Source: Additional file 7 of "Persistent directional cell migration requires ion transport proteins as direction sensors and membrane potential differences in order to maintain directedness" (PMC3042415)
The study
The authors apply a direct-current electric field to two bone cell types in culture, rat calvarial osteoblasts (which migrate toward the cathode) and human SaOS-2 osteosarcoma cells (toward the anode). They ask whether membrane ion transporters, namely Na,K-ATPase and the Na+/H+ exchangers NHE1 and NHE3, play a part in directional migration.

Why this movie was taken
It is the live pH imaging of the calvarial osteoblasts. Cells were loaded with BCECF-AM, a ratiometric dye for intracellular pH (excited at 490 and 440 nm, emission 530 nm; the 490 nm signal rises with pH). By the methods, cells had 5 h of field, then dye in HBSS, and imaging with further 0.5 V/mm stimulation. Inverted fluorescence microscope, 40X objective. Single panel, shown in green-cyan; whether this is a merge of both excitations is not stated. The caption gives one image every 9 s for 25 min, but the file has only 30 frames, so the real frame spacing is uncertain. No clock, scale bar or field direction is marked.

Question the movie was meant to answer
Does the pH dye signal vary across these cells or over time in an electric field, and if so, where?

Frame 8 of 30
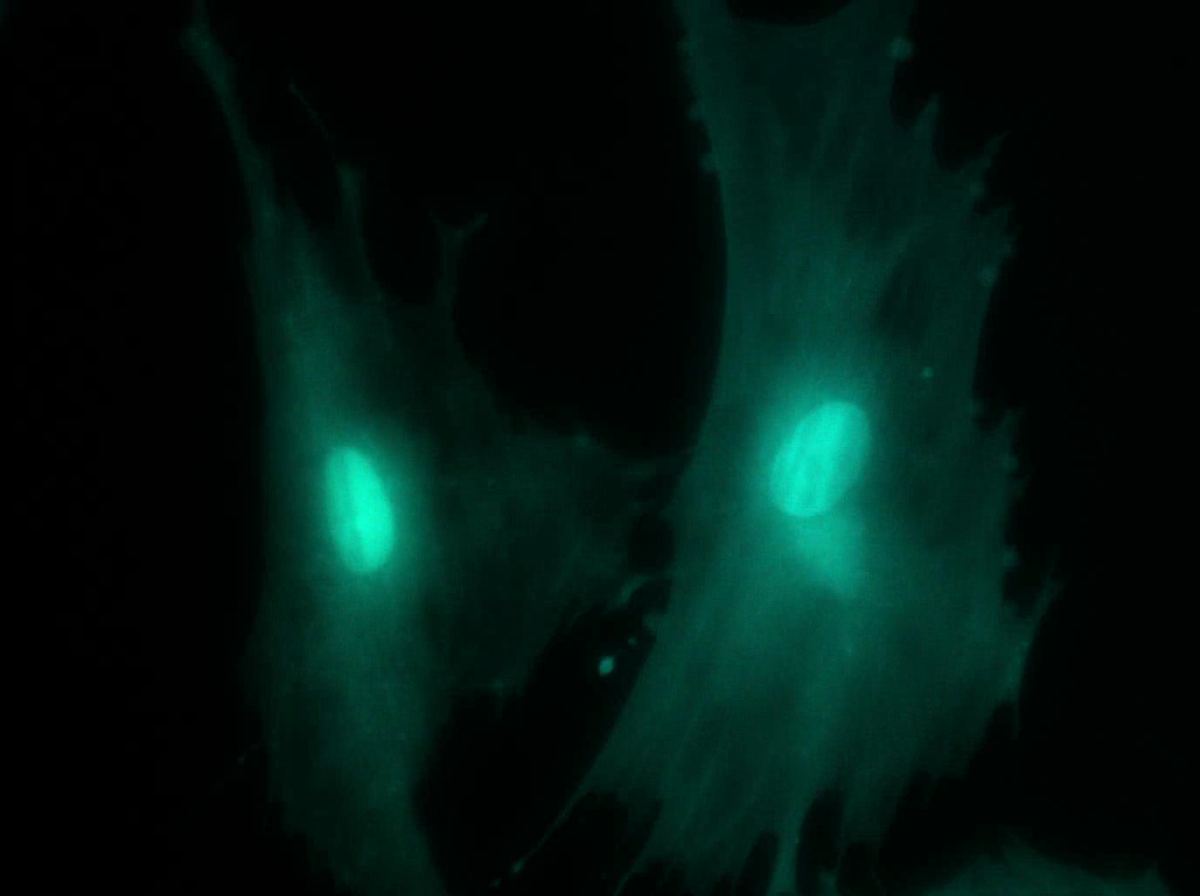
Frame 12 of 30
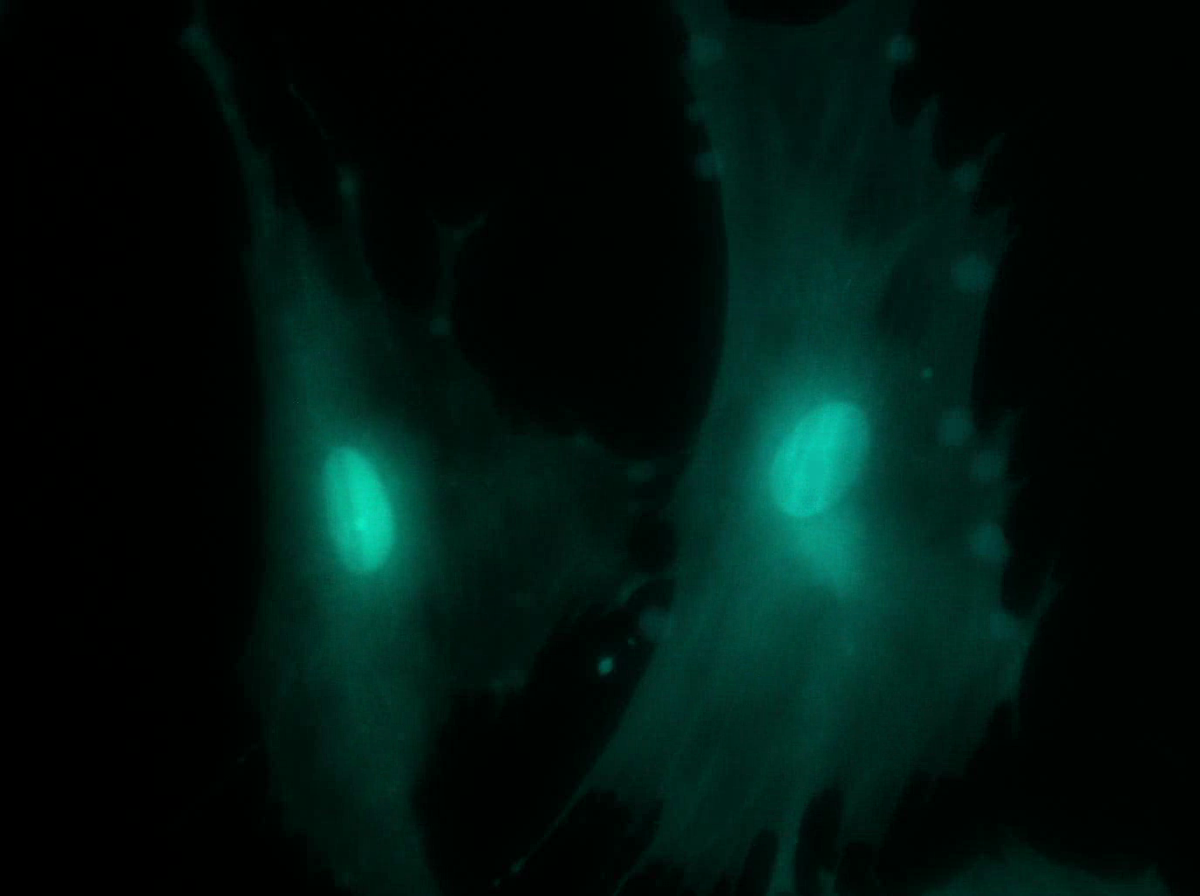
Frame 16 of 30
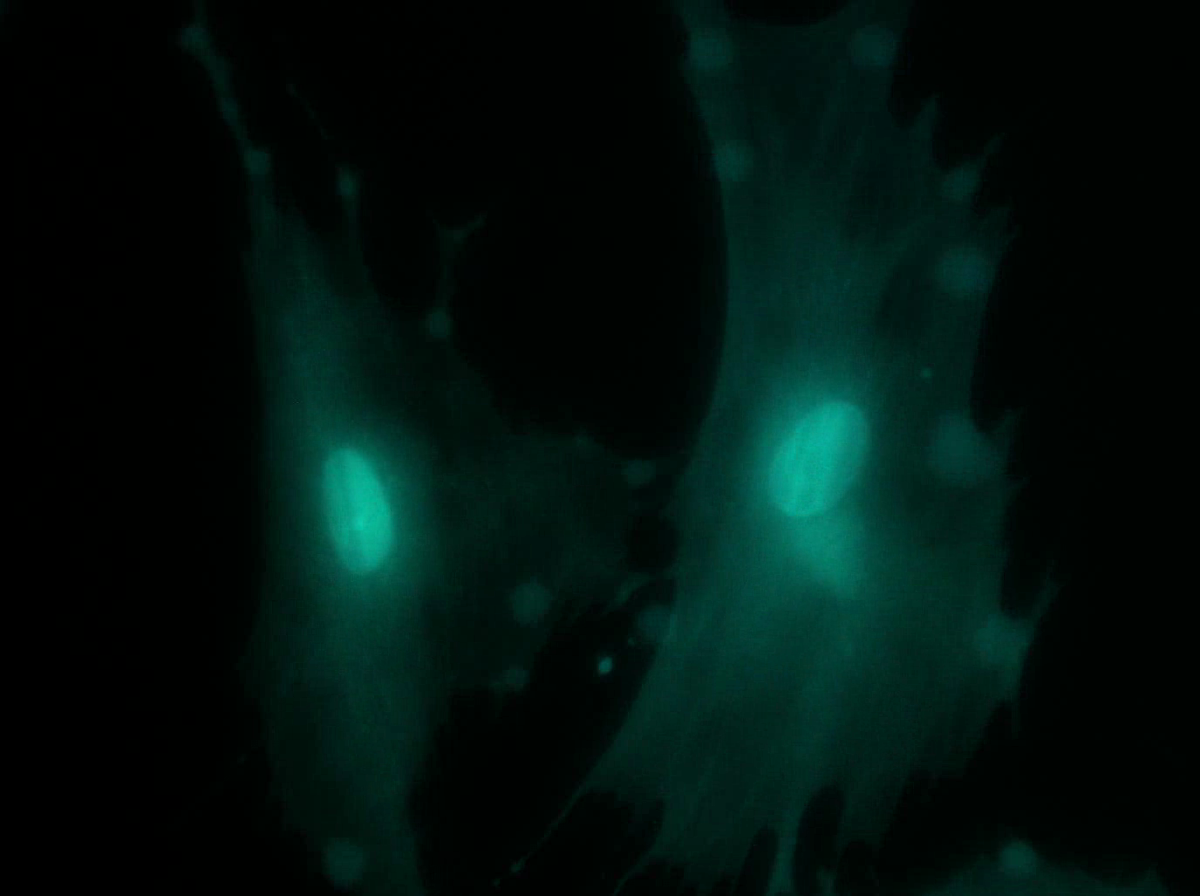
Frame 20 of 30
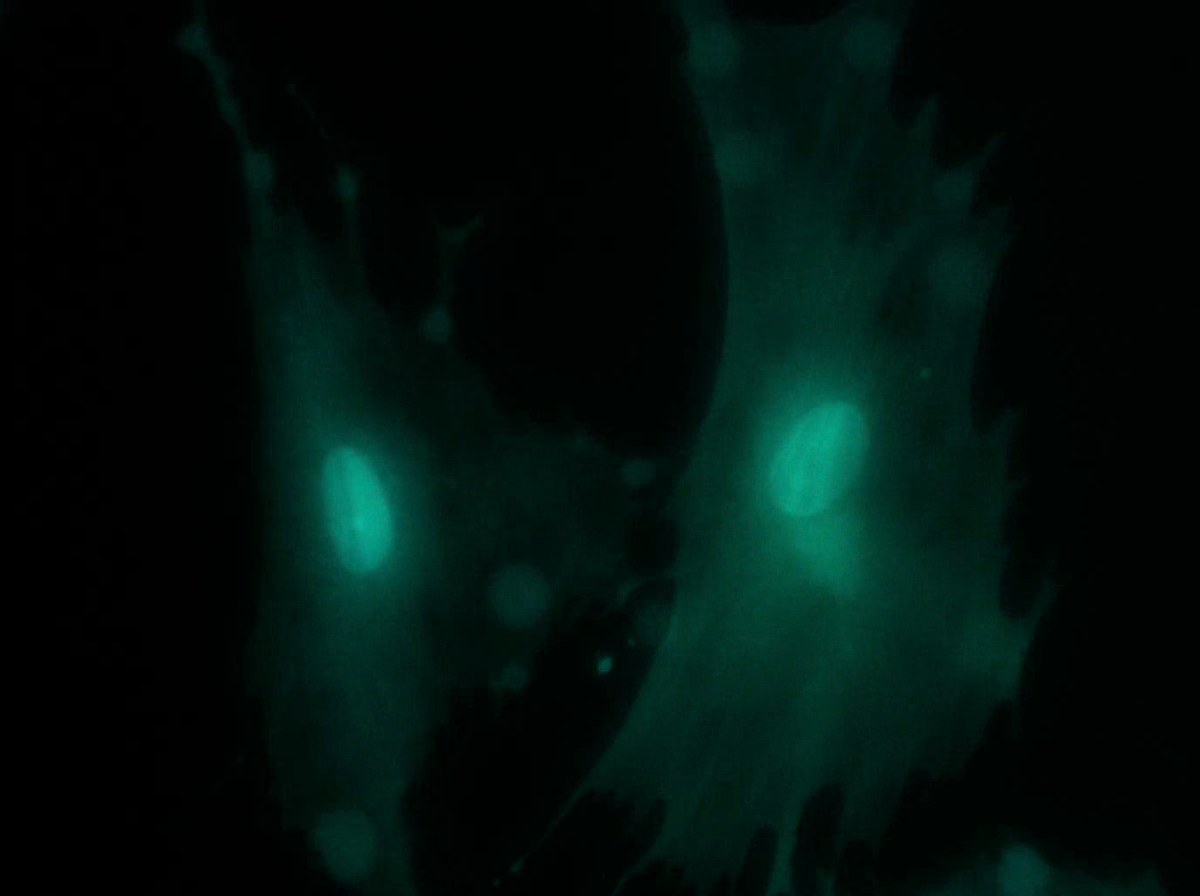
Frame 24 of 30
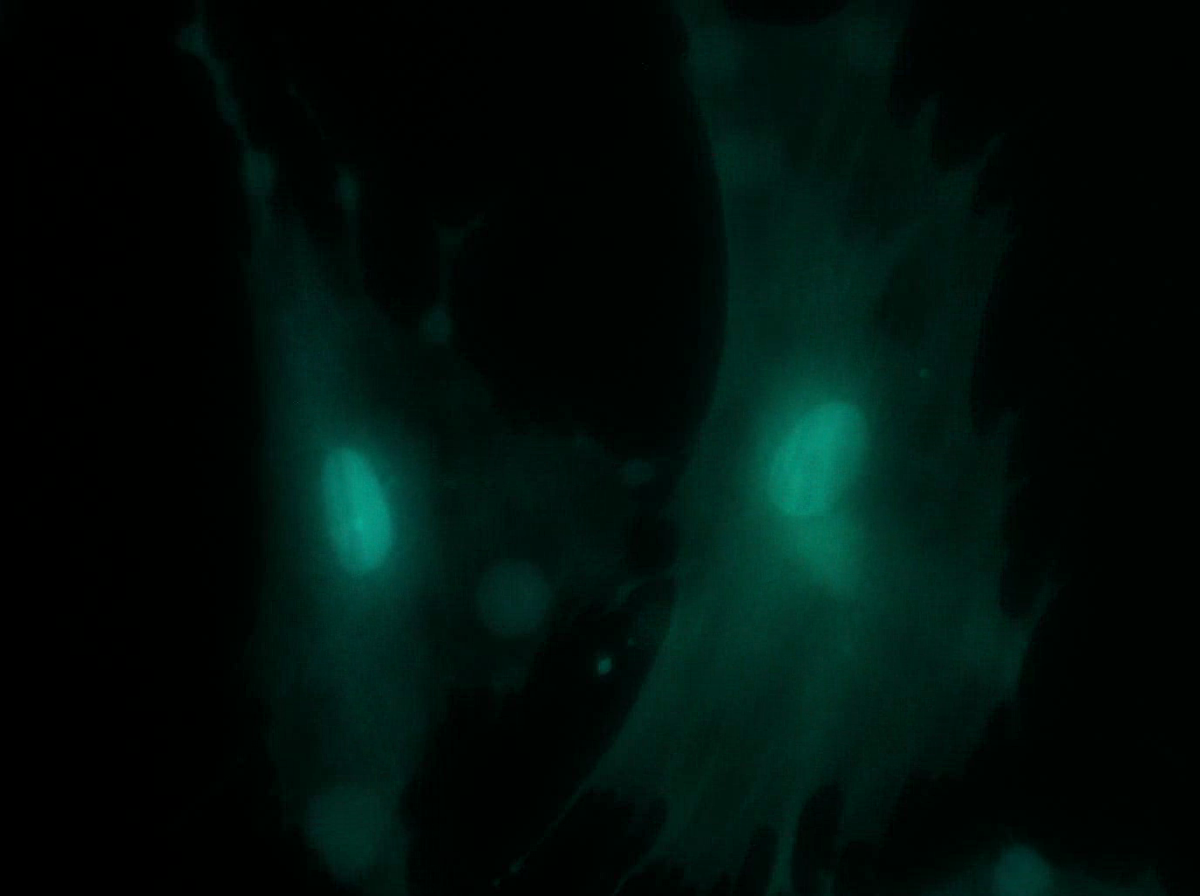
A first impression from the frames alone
One cell's green-to-blue balance flips as its dye loss pauses: possible hidden ratio record of abrupt alkalinization. Seen: up to about frame 14 both cells drift toward a bluer balance. Between frames 15 and 18 the broader cell becomes clearly greener and stays so to the end, while the slimmer cell stays bluer. The change coincides with loss of two blebs and with the halt in dimming. A change of dye amount, thickness or lamp intensity should not alter the balance in one cell only. Known: BCECF's 490 nm signal rises with pH, while its 440 nm signal is nearly pH-independent. Inference: if the two display components are the two excitations, this cell's pH rose within a few frames and held, for example as medium (about pH 7.4) entered a breach or as proton export was released. The brightness pause was brief, but the balance shift appears to last, which argues against simple dequenching. My notes treated the movie as having no ratio and missed this. The channel assignment is not stated.

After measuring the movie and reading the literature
One cell's pH-dye colour flips after bubbles vanish
In one of three bone cells in a single movie, the balance of the two pH-dye colours changed through the cell within about five frames, just as a surface bubble vanished, and stayed changed; this may mean the cell became less acidic, but the movie has no calibration and the cause is untested.

What cannot be tested comes first: the movie does not say which excitation has which colour, it has no pH calibration or membrane-integrity dye, and the step occurs once, in one of three cells. The other two movies are greyscale and cannot test repetition.

What is seen is clear. Two neighbouring osteoblasts loaded with BCECF fade side by side and drift toward blue. Then the broader one breaks away: its green/blue balance climbs from 1.21 to 1.29 between frames 15 and 20 and stays up, while the slimmer cell slides on. The third cell, mostly out of frame, does not step. At equal green brightness, blue falls 9% in the broad cell and rises in the slim one, so brightness alone does not explain it, and a lamp fault would have hit both.

Compression was the main worry. Constant-hue copies carrying the real brightness, at fixed quality and under rate limits, produced no such step; a step planted in the broad cell was recovered. The original codec is unknown.

The 'pause in dye loss' needs refining. Green runs 5-6% above trend, whereas blue hesitates about one frame and then falls, with a small blue rise in the lower body.

The timing is suggestive. A right-edge bleb is lost and two merge at frames 14-15; the merged bleb vanishes at 16-17. But bleb rearrangements at frames 10-14, and a later fading bleb, brought no step, so the link rests on one event.

Methods say merged 490 and 440 nm images were recorded, so the colours probably carry the ratio. If green is mostly 490 nm, this cell became more alkaline, largely undoing its earlier drift; I put that at 55-60%. A breach admitting medium is one cause (about 35%). Later loss rates and fading blebs favour it, but total green kept to the end is almost the same in both cells, 0.71 and 0.74, and the broad cell does not shrink. A large leak is thus not supported, and released proton export is a serious rival.

The paper does not report this. Figure 6B shows the same field at '4 min', about when the blebs had gone, in false colour that appears to follow brightness; before the step, blebs in the movie have a lower green/blue ratio than the nearby cell. The nearest opened outside paper, PMC6733836, links blebs to permeability; the passages returned measure no cytosolic pH. What is left as new is one uncalibrated, cell-wide ratio step at bleb loss. The raw 490 and 440 nm stacks would settle its direction.

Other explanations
1. Codec artefact (about 6%). Colour is often stale (73-94% of pixels unchanged in Cb). But constant-hue copies with the real brightness, in 8 settings (4 fixed-quality, 4 rate-limited, one of which duplicates another in effect), gave no step: 0.005 or less in the broad cell in the rate-limited runs, against 0.10-0.11 real. An injected broad-only step was recovered every time, though reduced at the lowest rate. In the bright core 99% and 86% of blocks got fresh colour at f15-16 and f16-17. The original codec is unknown.
2. One grey channel through a lookup table (<3%): equal G gives different B in the two cells and their order reverses.
3. Lamp, exposure or filter timing (<3%): the neighbour in the same frames shows no step.
4. Dequenching, focus or thickness (about 10% as main cause): should scale both components alike; may explain the one-frame pause in both.
5. Opposite colour assignment, so acidification (about 15%).
6. Proton export released or activated without a breach (about 25%): fits the ratio equally well and fits the small dye loss better.
7. Dye-binding or autofluorescence change (about 10%): untested.
Shares overlap because these answer different questions.

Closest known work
Nearest opened: PMC3042415 (source): same dye, same field; reports static 'pH bubbles', not a whole-cell ratio change.
PMC6733836 (opened at keywords): silver-induced irreversible blebs in glioblastoma cells with Ca2+ entry and a cation current; shares the link of blebs to permeability, but the passages returned have no cytosolic pH measurement and no ratio step at bleb loss.
PMC4339595 (opened at keywords): BCECF read as cytosolic alkalinization in plant abscission zones; slow, developmental, no bleb.
Abstract or opening only: PMC8293990 (swelling and blebbing in pyroptotic astrocytes), PMC11091701 (permeabilization with pH disruption in Candida), PMC4611486 (light damage in live imaging).
Recalled, not retrieved: a breached cell moves toward medium pH; bleb rupture precedes dye loss in injured hepatocytes.
Left as new: one cell-wide BCECF colour-ratio step coincident with bleb loss. Ten title/abstract searches found no report of it; full texts were not searched.

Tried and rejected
Brightness-only lookup table: rejected. Compression or rate control as source of the step: not reproduced, injected case recovered. My first thought that compression made much of the slow blue drift: weakened, since simulated drift over f5-15 was at most 0.018 in a check against 0.07-0.08 real. Core-to-rim spread of the step as a travelling front: not accepted, because dim blocks refresh colour later. Large dye leak: not supported by whole-cell loss (0.71 against 0.74) or area. Plume outside the cell: untestable, background frozen. Fixed-spot fading of the slim cell's thin-process bleb: not counted, since that bleb moved. pH units: not attempted. DiBAC movies as controls: greyscale. Noise correlation of green and blue (~0.7): uninformative, shared luma.

